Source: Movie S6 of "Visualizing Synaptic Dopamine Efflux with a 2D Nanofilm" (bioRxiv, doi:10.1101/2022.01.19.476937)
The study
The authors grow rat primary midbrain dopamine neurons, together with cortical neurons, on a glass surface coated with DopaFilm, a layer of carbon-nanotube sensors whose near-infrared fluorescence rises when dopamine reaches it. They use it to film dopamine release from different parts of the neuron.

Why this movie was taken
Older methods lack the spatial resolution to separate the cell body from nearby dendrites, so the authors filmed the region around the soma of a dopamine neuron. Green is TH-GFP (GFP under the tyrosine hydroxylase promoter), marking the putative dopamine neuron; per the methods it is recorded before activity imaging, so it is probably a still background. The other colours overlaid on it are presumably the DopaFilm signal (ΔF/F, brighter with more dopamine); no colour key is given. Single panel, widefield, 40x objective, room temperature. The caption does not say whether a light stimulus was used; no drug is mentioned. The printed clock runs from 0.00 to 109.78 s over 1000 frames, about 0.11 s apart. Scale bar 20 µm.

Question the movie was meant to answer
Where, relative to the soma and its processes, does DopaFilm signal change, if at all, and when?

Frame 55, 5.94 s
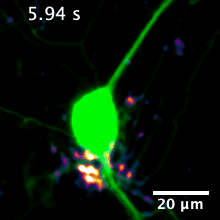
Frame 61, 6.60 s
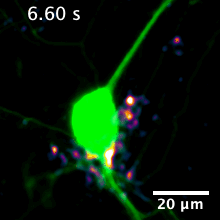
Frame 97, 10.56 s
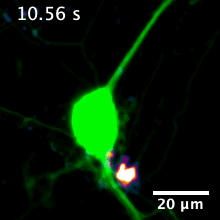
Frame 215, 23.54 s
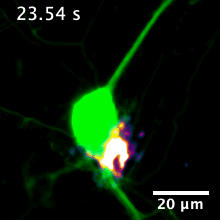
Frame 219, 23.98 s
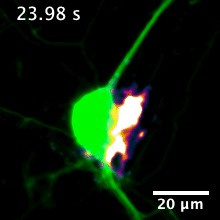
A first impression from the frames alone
A minor satellite spot in early bouts later becomes a saturated, detached release site. Seen: a weak spot about 1-2 µm wide sits here at 5.94, 23.54, 23.98, 25.30, 25.74 and 26.62 s, staying small even while the neighbouring flank saturates. At 40.48 s a detached saturated focus about 5 µm wide appears within roughly 1-1.5 µm of it, and a remnant at the old position is the last to fade at 41.14 s. The notes treated the 40.48 s focus as new and did not link it to the earlier spot. Inference: the same weak site probably switched from small to large output. Its modest response during the largest bout argues against unusually sensitive film, and the dimmer film between it and the flank argues against spread. It could be a varicosity of another cell that happened to fire strongly.

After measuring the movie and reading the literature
Recurrent dopamine spot beside one large, displaced release
A small dopamine-sensor spot beside one neuron lit up 24 times and was bright in 4 of them, and the single largest event, at 40.5 s, was centred about 1.6 µm away, so the movie shows event-to-event variation and no lasting switch from weak to strong.

Does a faint satellite spot beside this dopamine neuron become a strong release site? In this one cell, no lasting change is seen, though part of the observation is real. Raw dF/F and any control for this field are missing, so mechanism is untested.

A small spot recurs about 5 µm beyond the lacy right flank, at a position stable to about 0.4 µm. It is active in 24 events and exceeds 0.6 of the display range in 4: 1 of 6 before the 40.48 s event, that event, and 2 of 17 after it. At 24.2 s, between the stills the first reader saw, it reached 0.9. Its supposedly modest response in the largest bout therefore cannot argue against sensitive film.

The large focus at 40.48 s is genuine. It is absent one kept frame earlier, is separated from the flank burst by dimmer film, and merges with it next. Its centre is 1.64 µm from the usual spot, beyond earlier scatter, and two peaks 2.5 µm apart are resolved in one decay frame. By the first reader's own criterion this counts against one site. Several results count the other way: the old position was saturated too, the peak returned there during decay, no earlier independent peak was found at the second place, and both other detached sites I followed went from faint to saturated almost in place.

Nearby flank signals explain 78% of the spot's variance in sample, with 40.48 s the largest unexplained excess; the same fit wrongly predicts signal at 40.26 s. Seventeen of 91 active frames have a quiet right flank, leaving room for weak local release, while 17 of 68 strong flank frames leave the spot dark. The dopamine wash image is patchy, despite being called isotropic, so responsive film may contribute.

A faint TH-GFP process passes near the focus, so the site is not clear of labelled neurites, but its owner is unknown. In the paper's Fig S12C, apparently the same cell, the site is an unnumbered two-lobed patch without a trace, and at the position I registered by eye no Bassoon is visible.

Movie S5 shows by eye a place that is faint and later saturated; other movies are no valid test. Unequal and quantal event sizes are already reported in the published version, PMC9363124. Two adjacent loci are likeliest (50%), one site with one large event next (30%). Unclipped traces for each lobe would decide.

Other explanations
Same site, one unusually large event (30%). For: the old position saturates and is where the signal decays; 2 of 2 other detached sites examined from faint to saturated, A (157,116) and B (141,155), stayed within about 1-2 px. Against: 1.64 µm exceeds earlier scatter and the roughly 0.85 µm resolution expected for the stated 0.8 NA lens near 1.1 µm (inference; NA). Clipping or patchy film could produce the offset.
Flank spread read by patchy film, no local release in any event (10%). For: 78% of variance; Fig S2A wash image is patchy over a few µm though the text says isotropic. The spot neared saturation in the largest bout, so the reader's argument against sensitive film fails. Against: f369 focus is brighter than the gap; 17 flank-quiet frames.
Other or unresolved (10%). Whose process releases is a separate, untested question: another dopamine cell's varicosity remains possible. At the position I registered by eye from ROIs 1 and 2, I see no Bassoon or bright TH-GFP, which counts against a conventional active zone there, though it is a single image and the registration is rough.
Drift or splice: unlikely; position stable to 0.4 µm, only 1 identical consecutive kept pair.

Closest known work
PMC9363124 (opened, passages), nearest: published version of the source, with an animation of the same title. Same: localised dendritic hotspots about 3.2 µm wide, quantal events of different sizes, peak variability across sites. Left as new: only the event-by-event record of this one site.
PMC13632744 (opened, passages): DopaFilm hotspots assigned to boutons, amplitude correlating with Bassoon, clustered sites merging. Differs: axons, stimulated, no single site followed from weak to strong in the passages read.
PMC6754207 (not opened, abstract): RIM needed for evoked, not spontaneous, somatodendritic release; no site imaging in the abstract.

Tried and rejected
Lasting weak-to-strong switch: rejected (1 of 6 events above 0.6 before, 2 of 17 after). Uniqueness: weakened by sites A and B. Growth from the flank: not supported at onset, though a dim bridge exists. Pure spread: f369 is the largest residual, but the fit is in sample and saturated. Lag test: best at lag 0 with 0.22 s sampling, so it cannot separate source from spread. Earlier independent peak at the second lobe: none found, which counts against my two-site reading. Amplitude statistics across other movies: dropped as evidence because of overlays and palette misfit.

